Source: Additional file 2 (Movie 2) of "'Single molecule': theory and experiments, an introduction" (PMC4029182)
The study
A tutorial for students and scientists from biology, physics and chemistry. It introduces Brownian motion, the physics of single polymers, ways of manipulating single molecules, and molecular motors, using simple experiments and order-of-magnitude estimates.

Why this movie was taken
It is the example of a motility assay in the section on molecular motors. There are no cells: myosin molecules are grafted on a surface, and fluorescently labelled actin filaments are viewed by fluorescence microscopy, with ATP, the energy source, in the medium. The bright objects are actin filaments; the myosin is not labelled as visible. The source species of the proteins, the fluorophore and the ATP concentration are not given. Single panel, greyscale. Total time 15 s according to the caption; the frame interval is not stated and no clock is printed. There is no scale bar; a typical filament is said to be 10 µm long. The last frame supplied is almost blank, with horizontal streaks, which the paper does not explain.

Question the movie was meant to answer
How do actin filaments behave over time on a surface coated with myosin heads when ATP is present?

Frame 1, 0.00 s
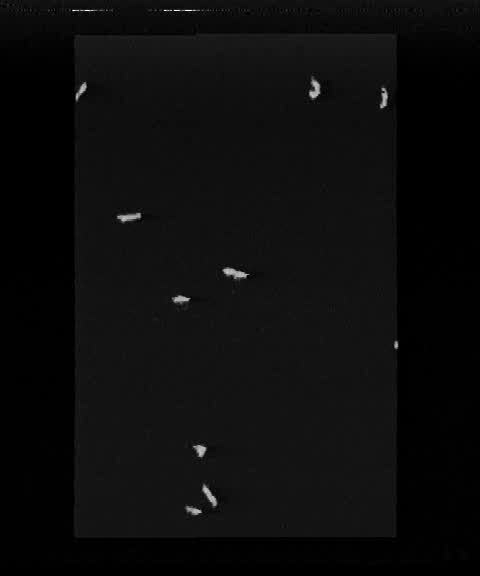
The system is muscle contraction stripped down to two proteins and a fuel: myosin molecules fixed to a surface, and labelled actin filaments lying over them in a medium containing ATP. In other work, each myosin head binds actin, swings its lever arm as it releases phosphate and ADP, and lets go when new ATP binds. Because the motors here are anchored, their strokes should push the actin instead. Actin is polar, and myosin reads that polarity; most myosins, including muscle myosin, move toward the barbed end, so a filament should glide lengthwise with its pointed end leading. The movie tests whether many brief, unsynchronised strokes add up to sustained, directed travel.

About ten separate actin objects lie sparsely on the unseen myosin, pointing in various directions, as expected if filaments landed at random and no flow aligned them. Most are short rods, but two near the top are bent. Free actin stays nearly straight over several micrometres, so these bends probably reflect heads pushing or holding different parts of a filament, though thermal bending or a landing shape is possible. The compact, wedge-shaped ones may be short fragments or folded filaments. One frame cannot show gliding, nor which end of any filament leads.

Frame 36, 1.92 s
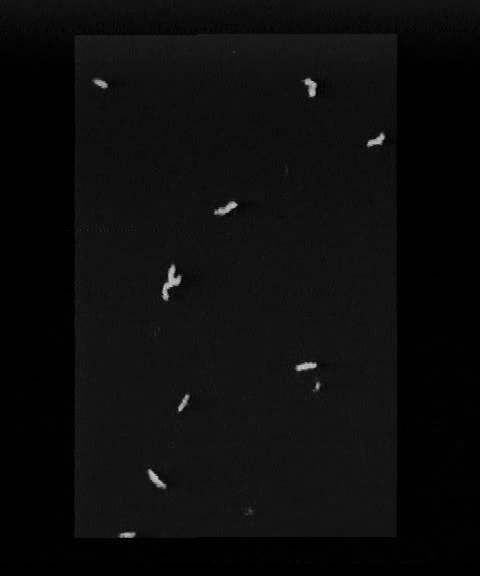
The anchored myosins are driving the actin: individual filaments glide lengthwise, so many brief strokes do add up to directed travel. The left-hand rod advances rightward at a fairly even pace, about four of its own lengths in 1.92 s, while another enters from the right edge and glides the opposite way. Neighbours moving in opposing directions rule out flow or stage drift, and the persistence rules out diffusion. Each mover keeps one end leading, presumably the pointed end. At typical muscle-myosin speeds of several µm/s, these filaments would be only a few micrometres long.

Paths can bend sharply: the central filament folds into a hairpin, turns back and meets its lower neighbour, making a three-armed shape. Probably the leading tip swings thermally until the next head catches it, and the rest follows.

That neighbour had nearly stalled, while the curled filament at the top circles on the spot: it makes nearly two clockwise turns, about one per second, around a point it never uncovers, its tail apparently trailing outside the loop. A held front end with active heads pushing the shaft behind it would do this; in other work, surface defects or inactive motors pin one end and the filament spirals (PMC12056559). The wedge-shaped object fades in place within about 0.5 s without travelling, so it probably left the surface.

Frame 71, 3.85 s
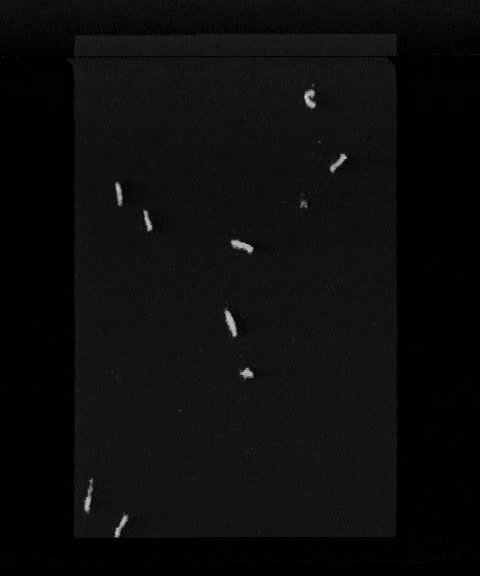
Myosin keeps pushing the actin, and the filaments are not bound to each other: the three-armed pair separates by 2.3 s, and both filaments glide off. The longer one arcs rightward and the shorter one turns up and left. Since the filament that had stalled was clearly the shorter, it is probably the second, so that stall was reversible. The filament near the right edge also barely moves until about 3 s, then glides inward, as if a few resisting heads finally let go.

Direction can change without reversing polarity. The top-left filament turns and then runs steadily downward, about a length every 0.33 s. Two filaments meet head-on in the lower half, and one swings sharply upward, its tip probably deflected onto other heads.

The curled filament keeps circling clockwise around the same spot, adding more than one and a half turns as it opens to a hook and closes to a near-ring. One sense of rotation, kept throughout, favours a pinned front with active heads pushing behind it.

One right-gliding filament is lost in an orderly way: its rear keeps advancing to a fixed point where its front has stopped, and within about 0.4 s only a faint spot is left there. Probably the front was driven off the surface and out of focus, though breakage is possible; bleaching would not shorten it from behind.

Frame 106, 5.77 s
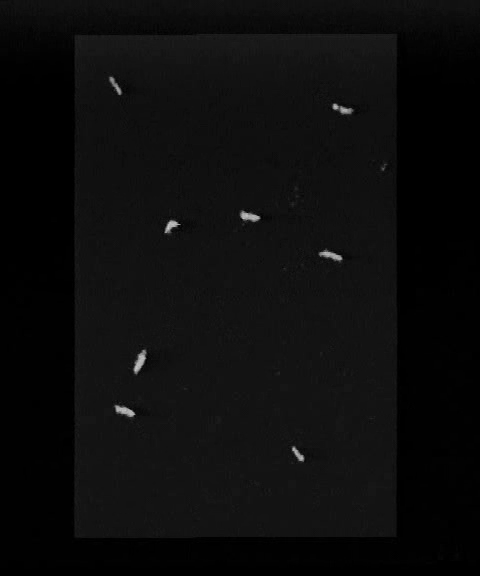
The most stubborn filament is now released. The curled filament at the top keeps circling clockwise for about one more turn, making roughly four and a half in all at about 1.1 s each, until about 5.1 s; then within 0.33 s it straightens and glides rightward. This supports the idea of a pinned front with active heads pushing behind it: its shaft was functional, and once the resisting hold gave way, the same motors could transport it. The star-shaped object likewise unfolds into a rod and travels steadily down and right, so at least one compact shape was a folded filament.

At left, two filaments slide past each other in opposite directions over the same patch of surface, so each filament's own polarity, not the orientation of the myosins, sets its heading. One continues upward at roughly a length per 0.33 s; the other slows and pivots, probably held by a resisting head. Most unhindered movers have similar speeds, while their headings wander: the lower central filament curves through a U-turn without swapping its leading end.

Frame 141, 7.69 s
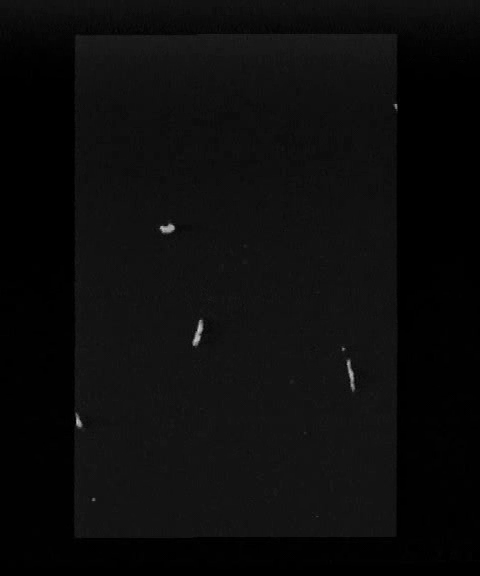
Myosin transport is now emptying the field: filaments are carried out of view faster than new ones enter. Of eight at the start, only three remain wholly inside, with two more slivers at the edges. The losses are traceable as gliding exits, two through the left edge, one through the bottom and one at the top, so the decline doesn't mean the actin is falling apart. The top-left filament seems to shrink to a spot just short of the edge, but no actin is ever imaged above that line, so it probably just glides out of the recorded area.

Motor output stays steady. The central filament curves downward and holds roughly a length per 0.33 s, while the one to its right bends nearly 90° and then runs straight down without slowing. Only the front sets a new course, and the heads drive the shaft along behind it.

One centre-left filament keeps flexing but gets nowhere: it moves down, folds, straightens back upward and hooks again within about one length. Its heads are active, so it is probably pinned by a resisting head or making very tight turns.

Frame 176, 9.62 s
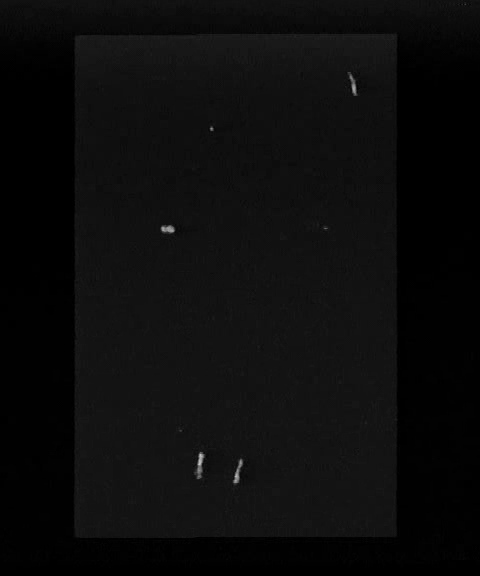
Myosin keeps transporting filaments at a steady pace, and arrivals now balance departures, so the emptying I described was a short-lived fluctuation. The right-hand filament curves from downward to rightward and exits, while one enters from the bottom and another from the top. The upward newcomer draws alongside the central filament, which is still gliding down; both cover about four-fifths of a length per 0.33 s. Similar speeds in opposite directions suggest the motors' pace doesn't depend on heading.

The top arrival emerges gradually, tip first, at the upper limit of the recorded area, so it glided in from the surface beyond. It then slows to about half the usual pace for roughly half a second before speeding up again. Fewer productive heads or some drag might explain the slow spell.

The centre-left filament swings through most of a clockwise turn between about 7.9 and 9.2 s, around one spot it always covers, then lies bunched and still, while its neighbour travels about five lengths. Such a fixed pivot favours pinning by a resisting head, with active heads pushing the rest around it, over freely made tight turns.

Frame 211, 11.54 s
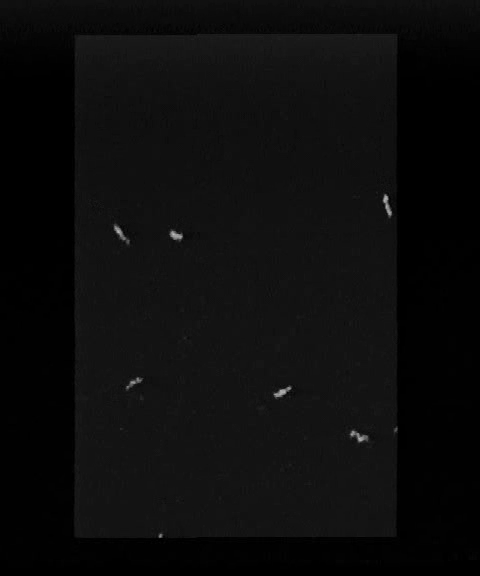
Myosin is refilling the field: filaments glide in from the surrounding surface, two through the left edge and one through the right, while only the central filament is leaving, through the bottom. Six lie wholly inside, so the population depends on traffic across the edges, not on loss of actin or flagging motors.

Speed varies within and between filaments. The top-right filament, slow earlier, now covers close to a length per 0.33 s except for a brief slowing as it bends. Its earlier slowness was therefore not a fixed property, and probably reflected which heads it met. Conversely, the upward-gliding filament swings rightward, then barely advances in the last 0.33 s, perhaps caught by a resisting head. The right-edge arrival creeps inward at under half the usual pace, kinking as it goes; active heads pushing against drag farther forward would do this.

The centre-left filament lies bunched and nearly still until about 10.8 s, then swings clockwise again through about half a turn around the same spot, straightening briefly on the way. Unlike the curled filament at the top, straightening did not free it, so its hold probably persists, while the push behind it comes in bouts.

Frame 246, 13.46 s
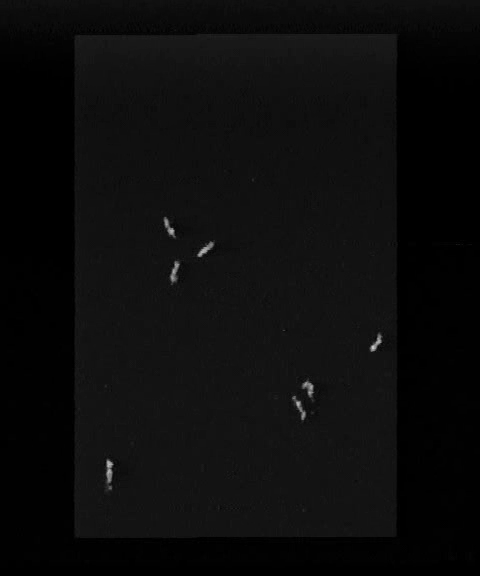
Myosin keeps moving most filaments, while a stall develops in view. The filament that had swung rightward stays almost still until about 11.9 s, slides on by most of a length in the next 0.33 s, then folds into an arch and stops for about a second, supporting the idea that resisting heads catch it, let go and catch it again. Probably the front is held while active heads push the rear up behind it, though a very tight turn could look similar. Its neighbour from the right edge recovers: it folds into a U, straightens with its front redirected upward, and reaches about two-thirds of a length per 0.33 s.

The centre-left filament changes its kind of stall. It stays straight and almost motionless from about 11.8 to 12.9 s, then swings back anticlockwise by nearly half a turn around the same spot. A hold near the rear, with heads pulling the shaft taut, could explain the straight phase; a hold farther forward would favour buckling. In other work, pinned filaments also reverse their sense of rotation, called beating (PMC12056559).

The top-right filament apparently skirts the right edge and curves back inside, while another enters at the bottom. Seven are now in view, so leaving the field need not mean losing motor contact.

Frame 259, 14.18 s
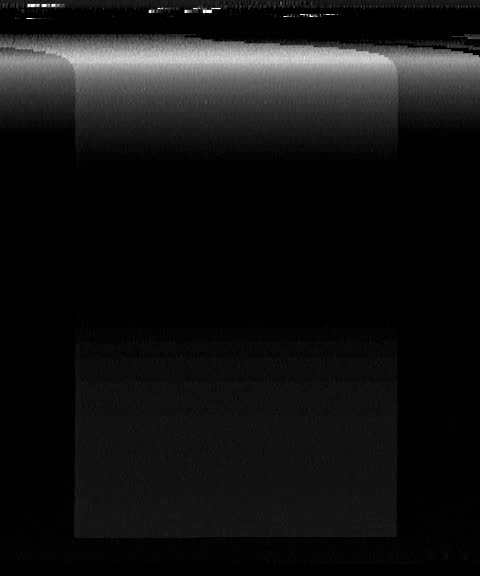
The actin can no longer be followed: all seven filaments are still gliding at 13.52 s, vanish together in the next 0.05 s, and none returns. The field's borders and background stay as they were, and the picture remains clean and empty for about half a second before streaks and a bright band spread beyond the assay field. The light or recording of the sample was therefore almost certainly cut first, and the video signal broke down afterwards.

Myosin could not clear the surface this way. In 0.05 s a freely gliding filament covers only about an eighth of its length, and most were far from an edge. If ATP had run out, heads would lock onto actin in rigor, leaving filaments bright but still. Simultaneous release is implausible, and freed filaments would take longer to diffuse away. Bleaching would dim them progressively, and they had lost only a little brightness since the start.

The last usable evidence therefore shows transport still working, with no general slowdown. Local holds buckled, turned or stalled some filaments, and several recovered. Whether the arched and centre-left filaments would also have escaped remains unknown.

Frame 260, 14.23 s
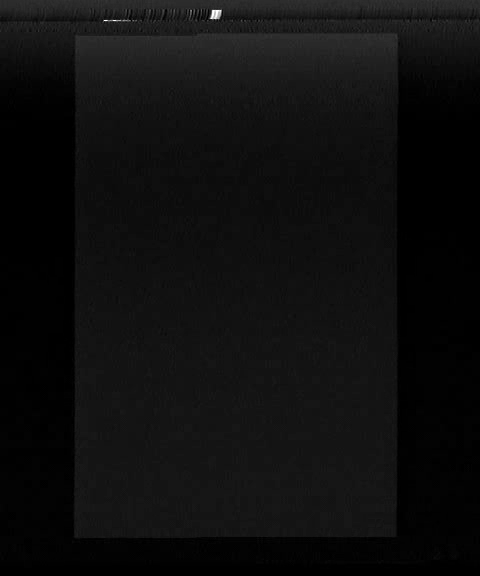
No actin or myosin behaviour can be read from this 0.05 s. The bright band fades to a nearly uniform, faint background with no filament in it, and such a fast, field-wide change fits an unstable video signal, not anything the proteins did. The motors were probably still gliding actin unseen, since nothing before the loss suggested that ATP was running out.

The movie's answer therefore rests on the frames up to about 13.5 s. Anchored myosin heads with ATP carried most filaments lengthwise, each keeping one end in front, along wandering paths at broadly similar speeds. Some filaments buckled, circled or stalled, probably where a few heads resisted while others kept pushing, and several later escaped. That mix is what many independent, unsynchronised motors acting on a flexible, polar filament would produce. Without a scale bar or stated frame interval, the speed remains relative, in filament lengths per unit of estimated time.

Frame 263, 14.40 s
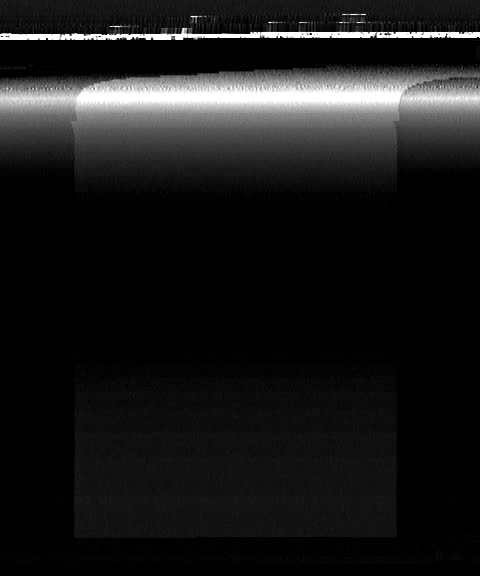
Neither actin nor myosin can be read here. The assay field stays empty of filaments until 14.34 s, then a bright band sweeps across it within 0.06 s and continues past both sides of the field. Labelled actin can only brighten where filaments lie, and no binding, release or motor stroke would light a sharp horizontal strip that crosses the field's borders, so this is a fault in the video signal.

The band has now come, gone and come back, which one switching-off of the light would not do. It first appeared about 0.6 s after the filaments had vanished from an undistorted picture, so the fault need not explain their loss; the sample's light or recording was probably already cut.

The blank stretch therefore says nothing about whether ATP lasted or filaments stayed bound. Myosin was probably still gliding actin unseen, and the arched and centre-left filaments' fates remain unknown.

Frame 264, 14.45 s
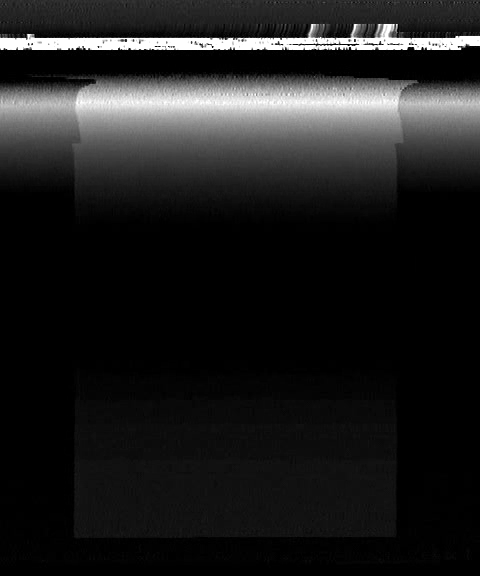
The actin and myosin remain unreadable: no filament reappears in this 0.05 s. The bright band only dims slightly and slips downward, while both side borders of the field are sheared sideways at matching heights. Motors pushing separate filaments could not displace both borders together, so this strengthens the case for a video-signal fault.

Even a clear picture would add little over this step, since a freely gliding filament covers only about an eighth of its length. The whole gap matters more. In the roughly 0.9 s since filaments were last seen at 13.52 s, unhindered ones would have travelled a little over two lengths if myosin kept its earlier pace, which is likely but unseen. That is also long enough for a held filament to escape, as the curled one did within 0.33 s, so the last recorded stalls cannot be called permanent.

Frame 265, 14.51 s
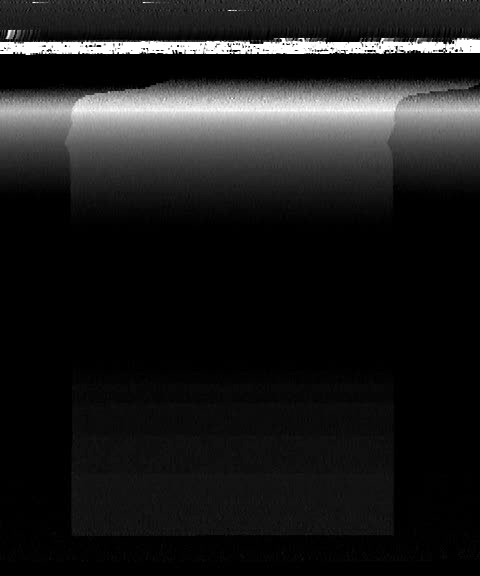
Nothing the actin or myosin did can be read from this 0.06 s. No filament reappears, and the bright band stays much the same while both side borders of the field again bend at matching heights, now in a different pattern. Distortion that changes this quickly yet shifts both borders together fits unstable video timing, as argued before, and cannot come from motors moving separate filaments.

The blank picture is therefore missing data, not evidence that the filaments detached or bleached or that the motors stopped. Myosin probably kept gliding actin through this step, since transport showed no general slowdown when last seen, at about 13.5 s, and the shared ATP supply had given no sign of running low. Whether ATP later ran low, or the arched and centre-left filaments broke free, remains untested.

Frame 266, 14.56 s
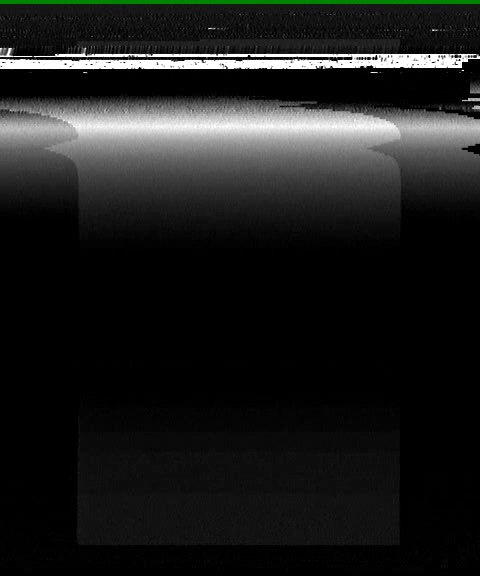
Neither the actin nor the myosin can be read in this 0.05 s either: no filament reappears, and the whole field, lower edge included, slips down and sideways while both side borders take on a new, matching distortion. Motors move filaments across a fixed surface and cannot move the field's own borders, so this is still the video fault.

The best reason to think gliding continued is fuel supply. In typical assays, millimolar ATP in the fluid above the surface would last the motors many minutes, and only heads touching actin use it quickly. The concentration here is not given, but fuel running out in the roughly one second since filaments were last seen at 13.52 s is unlikely. Gliding therefore probably continued, unseen, and the fate of the two held filaments stays open.

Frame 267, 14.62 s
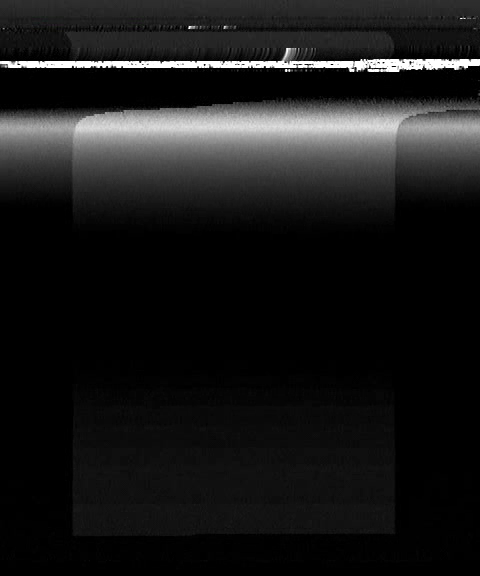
Neither the actin nor the myosin can be read in this 0.06 s: no filament reappears. The whole field shifts back up and sideways, and the matching notches in its two side borders smooth out together. Motors fixed to the surface move filaments within the field, not the field's own borders, so this is still the video fault.

The gap has now lasted about 1.10 s since filaments were last seen at 13.52 s, and the blank picture cannot separate the possible states of the motors. Gliding filaments, filaments locked in rigor and filaments released into solution would all be equally invisible. Continued gliding remains the likeliest, because transport was steady when last seen and ATP is unlikely to run out so quickly, but that is inference. Whether the arched and centre-left filaments broke free is still unknown.

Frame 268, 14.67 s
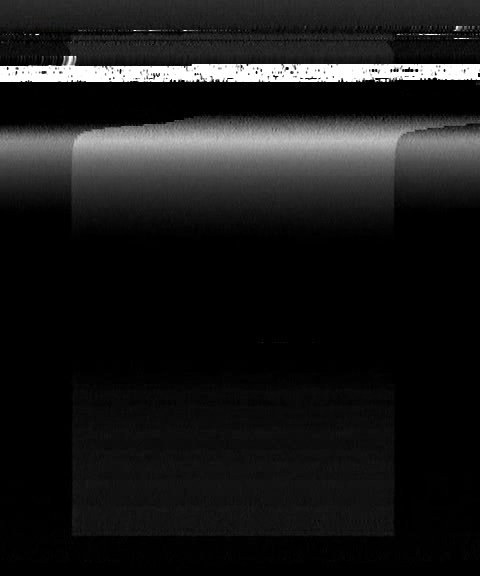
Neither the actin nor the myosin can be read in this 0.05 s. No filament reappears, and the bright band and the noisy strip above it sink together across the field and both its borders, as the strip thickens. Proteins confined to the assay surface could not cause this, so it is the same video fault.

The interval is short for the motors too. In other work, a fast skeletal-muscle myosin head on actin splits roughly ten to twenty ATP per second, so each head would complete about half to one cycle in this time. The source of this myosin isn't given, so that is only a guide. Gliding probably continued unseen, but these blank frames neither support nor weaken that. The fate of the arched and centre-left filaments is still unknown.

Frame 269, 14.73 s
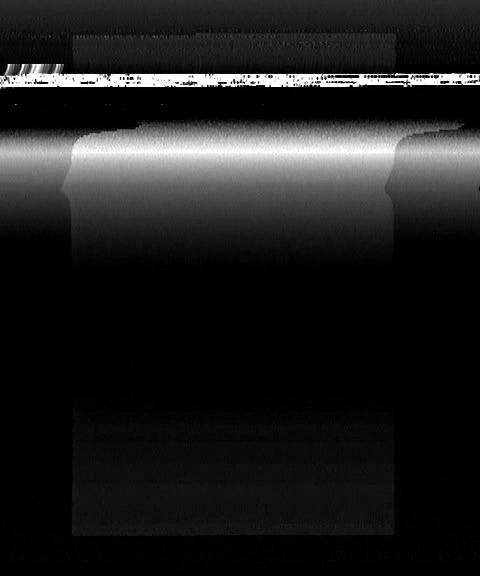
Neither the actin nor the myosin can be read in this 0.06 s. No filament reappears, and the band brightens and spreads downward across the field and past both its borders, which gain matching kinks. Motors moving separate filaments could not shift both borders alike, so this is still the video fault, and the brightening doesn't report more labelled actin.

Filaments have now been out of sight for about 1.21 s. At their earlier pace, unhindered ones would have glided about three lengths, enough to turn, cross or leave the field, so even a restored picture might not show which was which. Continued gliding is probable but unseen, and the fate of the two held filaments is still unknown.

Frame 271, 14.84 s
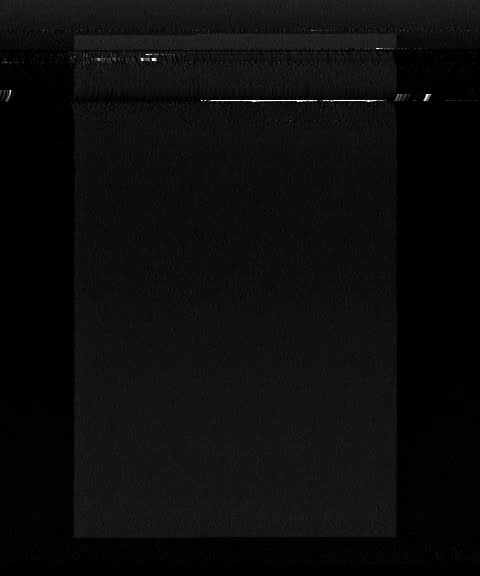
Neither the actin nor the myosin can be read in this 0.11 s. The bright band is gone and the field's borders are nearly straight again, yet no filament reappears. The thin bright line near the top isn't a filament: it is perfectly horizontal, far longer than any filament seen gliding, and lined up with streaks beyond both borders. The even, faint field isn't evidence of bare myosin either, since filaments that had detached, bleached or simply gone unrecorded would all look the same.

Filaments have now been unseen for about 1.32 s, roughly three lengths of unhindered gliding, which probably continued. The conclusion still rests on the frames up to 13.52 s: with ATP present, anchored myosin carried most filaments lengthwise, each with one end leading, along wandering paths interrupted by local holds that were often reversible. Whether the arched and centre-left filaments escaped was not recorded.

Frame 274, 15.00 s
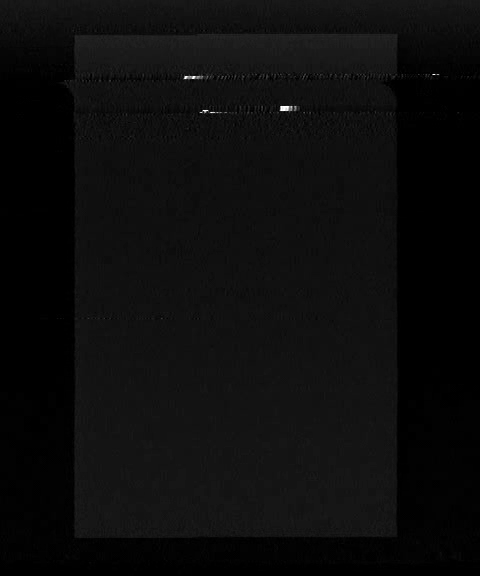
Neither the actin nor the myosin can be read in this last 0.16 s. No filament reappears, and the short bright dashes near the top aren't gliding fragments: they lie on horizontal lines that cross the field's borders and are replaced at unrelated positions within 0.05 s, when a free filament would cover only about an eighth of its length. This is still the video fault.

Filaments have been unseen for about 1.48 s, between three and four lengths of unhindered travel. Gliding probably continued, but the two held filaments' fates were not recorded.

One caution concerns absolute speed. At about two and a half lengths per second, 10 µm filaments would move near 25 µm/s, well above the roughly 10 µm/s reported for fast muscle myosin in other assays (PMC3413815). Either these filaments are shorter, as I guessed, or the time scale is compressed. The directed gliding, turning, circling and reversible stalling seen up to 13.52 s don't depend on that scale.

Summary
Surface-anchored myosin heads use ATP to push labelled actin filaments along. Each stroke is brief and unsynchronised, but actin's polarity, known from other work, makes the strokes add up. At 0 s, about ten actin objects lay in various directions. By 1.92 s, filaments were gliding lengthwise in opposing directions, each with one end leading, and unhindered ones kept to about 0.8 of a length per 0.33 s until 13.52 s, with no general slowdown. Their paths wandered, with hairpins and U-turns but no clear swap of leading end. Some filaments stalled, buckled or circled, probably where a few heads resisted while others pushed. A curled filament turned clockwise about four and a half times around one spot, roughly once every 1.1 s, until about 5.1 s, then straightened and left within 0.33 s; a centre-left one swung around its own fixed spot in bouts and was still held when last seen. Traffic through the edges thinned the field by 7.69 s and refilled it by 11.54 s. After 13.52 s all filaments vanished at once from a clean picture, and a video fault followed, so the final 1.5 s says nothing about the motors.

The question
With ATP present, actin filaments on myosin mostly glide continuously and lengthwise, turn along wandering paths, and sometimes stall, buckle, circle and escape. The movie shows this clearly in the frames from 0 to 13.52 s. The filaments sliding past each other in opposite directions before 5.77 s, and again around 9.62 s, rule out flow or stage drift as the main cause, and sustained travel rules out diffusion. The answer is partial on mechanism: without a no-ATP or no-myosin control, these frames cannot prove that ATP and myosin drive the motion, and neither heads nor filament polarity are visible. Absolute speed is also unknown, lacking a scale bar and frame interval.

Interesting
1. Holds are local and often reversible. The curled filament circled steadily in one sense and escaped at about 5.1 s; the centre-left one swung clockwise twice, with still spells between, then back anticlockwise, always over the same spot. Pinned filaments rotate and beat in other work too, with surface defects or inactive motors as pins (PMC12056559). I am confident of the circling and the fixed pivots, but only moderately that inactive heads cause them. Removing such heads by spinning the myosin down with actin and ATP, which raises the fraction of moving filaments elsewhere (PMC6494787), should reduce stalls; labelling the myosin could locate the holds.

2. Filaments turn sharply without clearly swapping ends or slowing. A thermally swinging tip probably finds the next head and sets the course; I am moderately sure. If so, lowering myosin density should lengthen the free tip and make paths wander more; labelling one filament end would test polarity.

3. The top-right filament glided in over the upper edge, moved at about half the usual pace for roughly half a second near 9 s, then sped up. It may have met fewer productive heads or more drag; confidence is low. Tracking many filaments over the same sites, at several myosin densities and ATP concentrations, would separate surface effects from filament effects.

